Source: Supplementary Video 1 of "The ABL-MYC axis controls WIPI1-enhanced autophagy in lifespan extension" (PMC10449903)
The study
The authors ask how the autophagy protein WIPI1 is regulated and what it does, using human cell lines and C. elegans. WIPI1 binds the lipid PI3P on forming autophagic membranes, so when it is fused to GFP it appears as bright puncta there.

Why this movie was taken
It is part of the description of GFP-WIPI1 structures in living cells. Human U2OS osteosarcoma cells stably expressing GFP-WIPI1 were starved of amino acids and serum (EBSS medium); imaging was 7 h 28 min after starvation began. It is a single greyscale panel, a small cropped field (126 by 114 pixels, 35 frames), in which brightness reports GFP-WIPI1. No other marker is described, so other cell parts are not labelled. The methods give live imaging at 37 °C on a widefield microscope with an ApoTome module, with 5–15 s between images; the exact interval for this movie is not stated. No clock or scale bar is visible in the frames seen.

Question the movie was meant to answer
What do GFP-WIPI1 structures look like in a starved cell, and do their shape, brightness or position change over time?

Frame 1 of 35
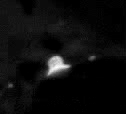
Amino acid and serum starvation lowers mTORC1 activity, which frees the ULK1 complex and the lipid kinase VPS34 to start autophagy. VPS34 makes PI3P on ER-associated membrane platforms (omegasomes), where the phagophore grows into a cup that closes around cytoplasm. WIPI proteins are β-propellers that bind this PI3P, and they help couple it to membrane growth. WIPI1 also binds endosomal PI3P and has been linked to tubule formation and fission there. The movie asks whether WIPI1 assemblies are stable or remodel in a cell more than seven hours into starvation.

At this moment the cell has concentrated GFP-WIPI1 in one very large assembly, with two small, dimmer puncta well apart from it and only a faint diffuse cytosolic pool. The large assembly is a rounded dome, filled but slightly weaker inside, sitting on a brighter curved base that tapers into a point at each end. The base probably carries more WIPI1-bound membrane, stacked or seen edge-on. The small puncta fit ordinary autophagosome formation sites. The large structure could be an expanded omegasome or phagophore, an enlarged PI3P-rich endosome, or several clustered membranes; GFP-WIPI1 alone cannot separate these. Nearby dark areas exclude the reporter, but their identity is unknown.

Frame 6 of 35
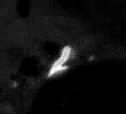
The large WIPI1 assembly is a flexible membrane structure that the cell reshapes within a few frames. The dome is drawn out obliquely by frame 2 and is a long, blunt arm by frame 3. After that the arm keeps roughly its length but bends, while the base stays fixed along the border of the large reporter-free area. The arm covers about the same area as the dome did, so existing WIPI1-coated membrane was probably rearranged rather than new membrane added.

The arm's edges are slightly brighter than its core, which suggests a wide tubule or a folded sheet, though optical-sectioning processing can sharpen edges. The cell may be pulling it along microtubules, or a sheet may be turning on its anchored base; without a cytoskeletal marker this is a guess. A rigid, spherical endosome now looks unlikely.

Both small puncta persist. The one beyond the arm dims, through WIPI1 loss or a focus shift, and the other drifts slightly.

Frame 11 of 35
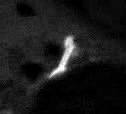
The cell keeps remodelling the large WIPI1 structure, from a branched form into a longer, slimmer, nearly continuous bent strand, and WIPI1 on it now falls clearly relative to the cytosol. The arm's foot shifts along the base, exposing a thin segment on one side and nearly absorbing the spur on the other, while the base's pointed end stays put on the border of the reporter-free area. This looks like a folded sheet or ribbon opening out on an anchored edge, or membrane flowing from base into arm.

The body is about nine times as bright as the cytosol in frame 6 but only about five times by frame 11. The picture hides this because each frame is rescaled to its brightest point, so the cytosol seems to brighten instead. Bleaching of all GFP alike would leave that ratio unchanged; WIPI1 release, thinning membrane or a focus shift fit better.

The tip advances slowly, then jumps between frames 10 and 11 and becomes a knob with a weaker core, possibly a curled edge, a loop or a swelling; nothing has detached. A dim lobe stays beside the arm.

The punctum near the base's pointed end is lost between frames 7 and 8, and the other fades to a diffuse patch. The faint strip beyond the base's point is hardly brighter than ordinary cytosol, so it need not be WIPI1-bound membrane.

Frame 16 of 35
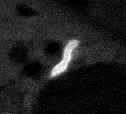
The starved cell now smooths the large WIPI1 structure from a kinked strand with a knobbed tip into one continuous, gently S-shaped band. The change is fastest at the start: by frame 12 the thin base has broadened into a wedge, and by frame 13 the knob has blended into the arm. From frame 14 the form largely holds, and only the tip bends further by frame 16.

The base thickens while the whole becomes slightly shorter, which argues against steady one-way flow from base into arm. The structure's total signal relative to the cytosol stays nearly level here, so a folded ribbon turning its flat face toward the viewer explains the extra width without new WIPI1. The knob was therefore probably a fold or curl of the same membrane, not a budding vesicle.

The base end stays on the border of the reporter-free area, still suggesting an anchor. Shifting patches in the cytoplasm beyond it are barely brighter than the cytosol and come and go, so they show no stable extension of the structure. The side lobe is hard to distinguish by frame 16. Another dark, reporter-excluding body comes into view from frame 14 next to the one near the base, probably an organelle moving into the optical section.

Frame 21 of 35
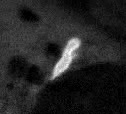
The large WIPI1 structure keeps changing shape reversibly, while its base stays against the border of the reporter-free area. By frame 17 the blunt base has drawn out a thin tail along that border. Above the tail, the membrane spreads into a broad foot with a bright lower edge, clearest in frame 19. The foot then narrows, and by frame 21 foot and tail have merged into a smooth wedge.

The far tip meanwhile rounds into a head with a brighter rim and weaker core but stays attached, so the earlier knob was probably a recurring conformation rather than a bud. Tail and foot probably show a ribbon or flattened sac twisting and refolding on its attached edge. The body is wider but dimmer relative to the cytosol, falling from about 4.6 to 3.7 times its level. Spreading of the same WIPI1 over more visible area explains part of this, but the total also drops by roughly a fifth, so some WIPI1 or membrane probably leaves the plane or is released. Uniform bleaching would dim the cytosol as well.

Nearby dark bodies shift independently, so whole-cell drift cannot explain the remodelling. The large, smooth-edged reporter-free area is probably the nucleus: in other cells of this line GFP-WIPI1 is likewise weak inside a large, smooth oval nucleus. No DNA marker confirms it here.

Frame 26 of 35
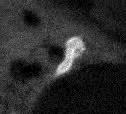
The starved cell now shifts the bulk of the large WIPI1 structure toward its free end, turning a fairly straight band into a narrower stalk with a broad, folded head. The base loses its taper by frame 22, and the head bends over in frame 23. A dim lobe beside the neck, on the side facing the reporter-free area, brightens from about 1.6 to 2.2 times the cytosol as the head widens, although the body as a whole goes on losing contrast. In frames 24 and 25 a narrow, WIPI1-poor gap separates lobe and head; by frame 26 they have largely joined, leaving a small weak spot.

The lobe is therefore probably part of the same folded sheet, brought into focus or overlap as it curls, though local WIPI1 recruitment could add to it. The gap may be cytoplasm between two membrane folds, but this does not demonstrate autophagosome closure.

The base end retreats along the border by about a tenth of the body's length, so its attachment probably slides or stretches rather than being a fixed anchor, as I suggested earlier. Beyond it lies only cytosol-level signal. The two dark bodies nearby press together and by frame 24 look like one elongated body; whether they touch or fuse cannot be told without a marker.

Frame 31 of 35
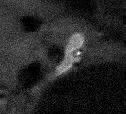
The large structure keeps losing WIPI1 signal relative to the cytosol, and a compact GFP-WIPI1 punctum beside it becomes the brightest object in view. The gap between lobe and head reopens by frame 27, so their joining in frame 26 was temporary. In frame 28 a small spot lies at the outer mouth of that gap, between head and lobe, and by frame 31 it sits within the gap beside a small WIPI1-poor pocket.

The punctum stays at about three to four times the cytosol from frame 28 to 31, whereas the body falls from about 2.8 to 2.1 times. The punctum therefore stands out largely because the body weakens; there is no clear sign that WIPI1 is being transferred into it. It could be a local PI3P-rich patch, a tightly curled edge seen end-on, or a separate vesicle arriving. Its persistence over several frames makes noise unlikely, but nothing shows autophagosome closure or clear detachment.

Because the body dims against a cytosol that does not, bleaching alone fits poorly; WIPI1 release, thinner membrane overlap or a focus shift are likelier. The pale band beyond the base matches the cytosol in brightness: it is a corridor of cytoplasm outlined between the reporter-free area and the merged dark body as that body shifts toward the border. The lobe still connects to the body, supporting one folded structure.

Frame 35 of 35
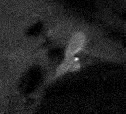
The side lobe and the bright GFP-WIPI1 punctum now move separately, and both end up nearer the structure's base. Between frames 31 and 32 the lobe beside the neck is replaced by one at the foot, against the border of the reporter-free area. It either slid there as the sheet refolded or is a new fold coming into view. The punctum stays near the neck meanwhile, so it is not a fixed part of the lobe. It then moves toward the base by about a sixth of the body's length between frames 33 and 35, ending in the notch between head and lobe. A small PI3P-positive vesicle or a mobile membrane patch fits better than a curled lobe edge, although contact and fusion cannot be distinguished.

Two spots lie side by side in frame 32 but only one remains in frame 33. A dark body elsewhere is also doubled in frame 32, so the pair is probably one punctum moving between the exposures that ApoTome combines, rather than two puncta merging.

The lobe looks nearly separate in frames 32 and 33, then broadly rejoins the base by frame 35 as a notch opens beneath the head. The body is now less than twice as bright as the cytosol. Its apparent further fading in the last frame is shared with the cytosol and reflects display scaling, not WIPI1 loss. Overall, this WIPI1 structure persists near the reporter-free area while refolding and fading; autophagosome closure is never shown.

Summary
Starvation allows VPS34 to make PI3P on membranes, and WIPI proteins bind it and support phagophore growth; WIPI1 also acts on endosomes. Imaging began 7 h 28 min into starvation. At 5–15 s per frame, the 35 frames span roughly 3–8.5 min.

The cell holds most of its visible GFP-WIPI1 in one large assembly. It is a dome on a bright base in frame 1, a long bent strand by frame 11 and a wider band by frame 21. By frame 26 it has a stalk and a folded head. Its base stays close to the border of a large reporter-free area, probably the nucleus, but slides along it. The two small puncta fade early.

Throughout, the body loses signal relative to the cytosol, from about ten times its level to less than twice. From frame 28 a compact punctum appears between head and side lobe. The lobe relocates to the base between frames 31 and 32, and the punctum reaches the notch between head and lobe by frame 35. A folded sheet or flattened sac that repeatedly bends probably explains most of the shapes. The authors' legend calls such structures dynamic omegasomes, but no second marker shows this here, and closure is never seen.

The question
The movie answers this clearly for shape, and partly for brightness and position. In this cell, GFP-WIPI1 forms a large, flexible, continuous structure as well as small puncta. Frames 1, 11, 21, 26 and 35 show its shape changing without the structure disappearing. It stays in the same neighbourhood while its free end, base and lobe move; the late punctum clearly relocates. Each frame is rescaled to its brightest point, so only ratios to the cytosol are informative. By that measure the body falls by about half by frame 11, more slowly to frame 28, and again to the end. Bleaching all GFP equally would not lower this ratio; WIPI1 release, thinning and focus remain possible. One cell, one optical plane and no second marker prevent generalisation or identification.

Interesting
First, the body fades against the cytosol while the punctum keeps roughly three to four and a half times its level, so nothing shows WIPI1 passing from one to the other. I am fairly sure of the contrast loss, but not its cause. Another movie of this line (Supplementary Video 4) offers a parallel: a bright WIPI1 patch over a nucleus spreads within minutes into a broad, thin sheet, dimming as it widens, with a bright rim along the nuclear edge. Spreading and thinning may act here too. Raw-intensity z-stacks, a separate PI3P probe, FRAP and acute VPS34 inhibition would test this.

Second, the structure is unusually large. The strand is about two-thirds as long as the nuclear edge's radius of curvature, so probably several micrometres, whereas omegasomes in other cells peak near 1 µm (PMC9562894). Its base stays beside the probable nucleus, so tethering to perinuclear ER or the nuclear envelope is a reasonable guess. WIPI1-positive endosomes can also carry micrometre-long tubules when fission fails (PMC9108610), though a broad sheet fits less well. DNA, ER, endosome and DFCP1 markers with electron microscopy of the same cell would help.

Third, a dark, reporter-excluding body remains beside the arm, which curves around it in frames 21 and 26, and two others nearby come together by frame 24. They could be organelles or cargo in contact, or simply obstacles. My confidence in a functional link is low. Lipid-droplet, lysosome and mitochondrial markers, plus LC3, could identify them and test for engulfment.

